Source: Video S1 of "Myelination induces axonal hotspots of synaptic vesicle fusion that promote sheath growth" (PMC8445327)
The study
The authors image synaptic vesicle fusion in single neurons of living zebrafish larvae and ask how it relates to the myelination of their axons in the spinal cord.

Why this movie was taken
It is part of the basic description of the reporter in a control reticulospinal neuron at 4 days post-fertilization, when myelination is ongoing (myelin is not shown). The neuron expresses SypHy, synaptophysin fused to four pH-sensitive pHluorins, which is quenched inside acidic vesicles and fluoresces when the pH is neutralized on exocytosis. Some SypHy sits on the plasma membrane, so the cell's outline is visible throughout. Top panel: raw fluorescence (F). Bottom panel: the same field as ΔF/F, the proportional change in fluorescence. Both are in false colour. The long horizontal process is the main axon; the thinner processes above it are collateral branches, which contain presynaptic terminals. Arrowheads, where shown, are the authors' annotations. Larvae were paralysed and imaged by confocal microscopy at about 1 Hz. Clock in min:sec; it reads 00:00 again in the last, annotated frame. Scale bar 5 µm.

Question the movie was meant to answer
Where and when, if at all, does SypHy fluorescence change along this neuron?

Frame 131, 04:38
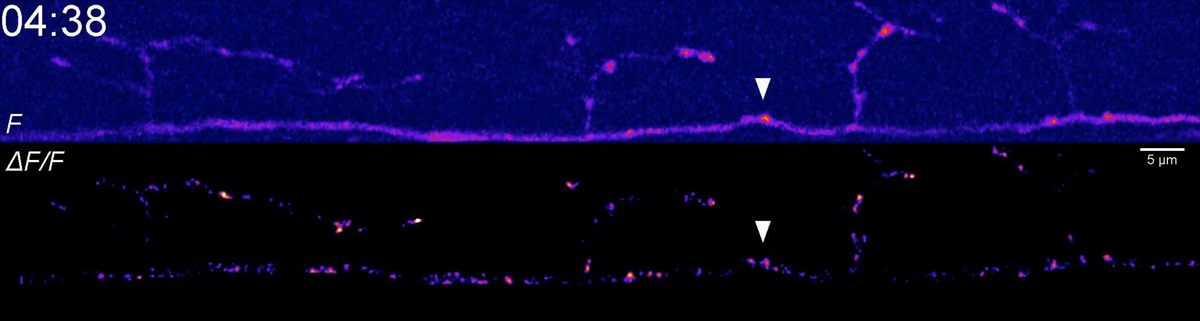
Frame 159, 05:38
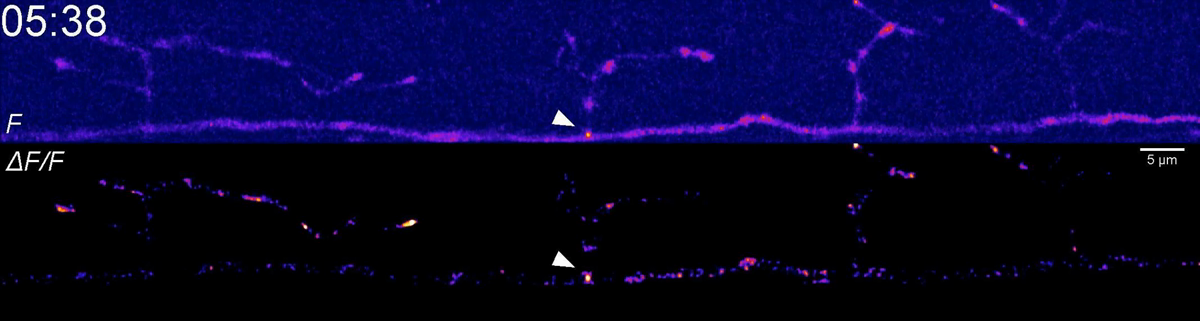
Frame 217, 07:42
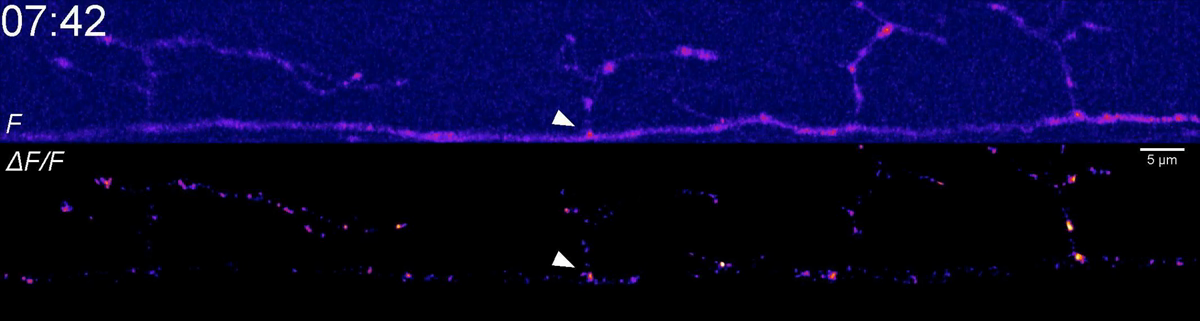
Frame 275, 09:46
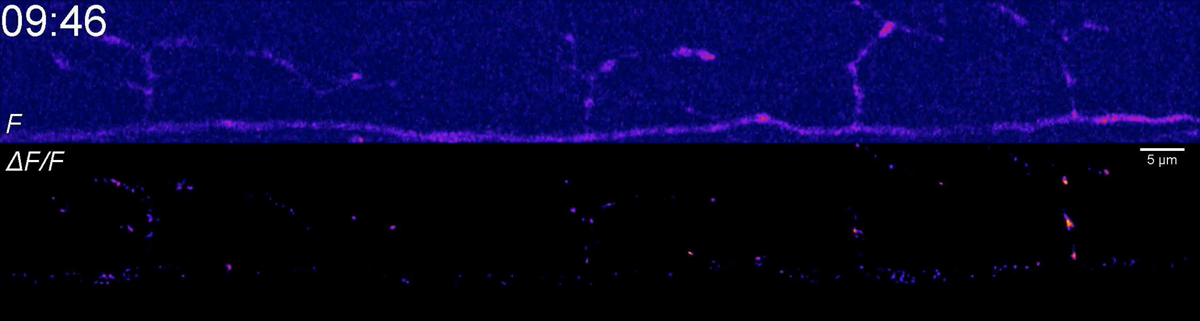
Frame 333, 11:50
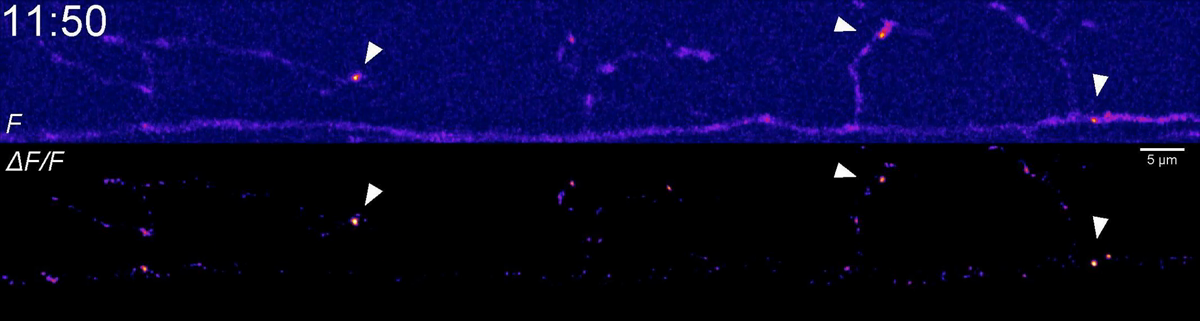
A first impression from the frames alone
Distant sites rise in the same frame while the membrane between them stays quiet. Seen in the notes' frame-by-frame reading: three pairs start within one interval of about 2 s, at separations of roughly 20, 10 and 110 µm. Events are sparse over 16 min, so three coincidences look more than random, but no statistic has been calculated. Inference: one action potential or burst reaches every site, and only a few low-probability sites respond, including axon shaft. The movie would then reveal firing epochs as well as release sites. The pairs are also spatially mixed (shaft with collateral), suggesting a common trigger for axonal and collateral fusion.

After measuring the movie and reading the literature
Distant fusion events sometimes start together, perhaps by chance
In one living zebrafish neuron, three pairs of vesicle-release flashes at separate places each began in the same two-second frame, but 29 of 35 clear flashes began alone and the coincidences do not reliably exceed chance, so a shared nerve impulse is possible but not shown.

What would settle this, blocking spikes or recording calcium or voltage alongside SypHy, cannot be done with these files. What follows is a count of coincidences.

A neuron's main axon and its side branches both release vesicles in this movie, and the first reader saw three pairs of separate sites flash together. All three pairs are real. At frame 93 the axon bend and second collateral stem, about 20 um apart, rise in one frame; at 225 the first collateral stem and a bouton about 11 um away; at 324 the first collateral base and an axon spot about 106 um away. The rest of the neuron stays level and movement at onset is about a tenth of a micron, so a twitch is an unlikely cause. In a toxin-silenced axon the same detector finds only six events.

Are three too many? In the cleanest event list the three pairs are the only same-frame pairs, and 29 of 35 events start alone; 1.3 pairs are expected by chance (p=0.14). Other thresholds and onset rules run from none to about tenfold, with nominal p from 0.01 to 1.0, uncorrected. One strong-looking result, three pairs among 30 events, is really a single triplet at frame 93 whose third member did not survive re-dating. Allowing one frame either way, nothing is significant. Stretches of the neuron do not start together more than shuffled ones, distant membrane does not rise faintly at event times, and event ends coincide as often as starts. Power is limited: two truly shared pairs would be detected a third of the time.

Other recordings lean against a general effect. A second axon, mmc5, has suggestive groups, but 22 of its 26 step-fitted events start alone (p=0.36). Five further unsilenced recordings contain no pair, where about three would be expected within one frame either way; detection in mmc6 was poor.

So a spike or burst reaching every site, with few responding, is plausible but untested. It fits the paper's finding that driving the neuron raises fusion in axon and collaterals. At two seconds per frame it cannot be told from a slower signal. In the parts I read, the paper reports rate, size, duration and place, not timing between sites; the images of Figures 2, 4, 5, 7 and S1-S4 were not viewed. A 2024 review from the group leaves synchrony open. This is a lead for a pooled shuffle of scored events, not a result.

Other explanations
1. Shared spike or burst fusing vesicles at a few low-probability sites (about 30%). For: pairs 1 and 3 join shaft and collateral (2 of 3); one-frame onsets; nominal excess among strong events; capsaicin/TRPV1 raises axonal and collateral event rates in the source paper. Against: excess depends on threshold, none within +-1 frame, 29 of 35 events alone, no faint rise elsewhere, no pair in 5 other recordings. At 2 s per frame, a spike, burst or slow signal cannot be told apart.
2. Mobile puncta entering the focal volume (about 5%, mainly pair 3's axon spot). For: that spot shifts under 1 um. Against: abrupt local brightening; z-stack acquisition.
3. Twitch, focus shift or brightness step (under 3%). Against: paralysed larva, small shifts at onset frames, rest of neuron unchanged, events last about 12-37 frames. For: the window near pair 3's base moved more than usual at frame 325, one frame after onset.
4. Local spread, pair 2 only: both sites are on one collateral, about 11 um apart; untested, and cannot explain pair 3.

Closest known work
Nearest, opened by passages: PMC11427734, a 2024 Edinburgh review that describes SypHy as its own earlier work. It says it is unclear whether axonal fusion occurs synchronously and with high fidelity for each action potential. Same question, no measurement; what is left as new here is only a first, inconclusive count of site-to-site coincidence.
PMC8445327 (source, opened): same data and activity-regulated fusion; no synchrony test found.
PMC6739339 (opened by passages): SypHy with bafilomycin in zebrafish reticulospinal axons maps exocytosis sites; no synchrony passage found.
PMC9206079 (abstract opening only): synchronous versus asynchronous glutamate release at many outputs of single pyramidal cells at 4 ms; establishes the general principle at synapses, not on axon shafts in vivo.
PMC3457933 (abstract opening only): release efficacy varies among synapses of one axon.
Four searches found no site-to-site coincidence study of spontaneous SypHy events along a myelinating axon.

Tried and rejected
Pair 3 two frames apart: rejected; the spot starts at 324 and then shifts.
A third partner at frame 93 (x=910): rejected; re-dated to 90 or dropped.
mmc5 excess of 15 vs 8.4, p=0.03: partly spurious, with edge detections of infinite dF/F; 6 vs 3.65 after cleaning and 2 vs 1.3 after step fitting.
Drift estimate in a check: pinned by static overlays, replaced in a check (a first attempt failed with an error).
Onset rule in a check: borrowed neighbours and mis-dated some events, replaced by the step fit of a check. The smallest p (0.010, 14 events) came from that rule and one of many thresholds, so it is not relied on.
The step fit drops real events at high thresholds, including one site of each pair, so its zero among 11 events is weak evidence against.
mmc6 was decoded at every second frame, about 5 s, and the detector found only 2 step-fitted wild-type events there although the authors annotate more, so its lack of pairs is weak evidence.

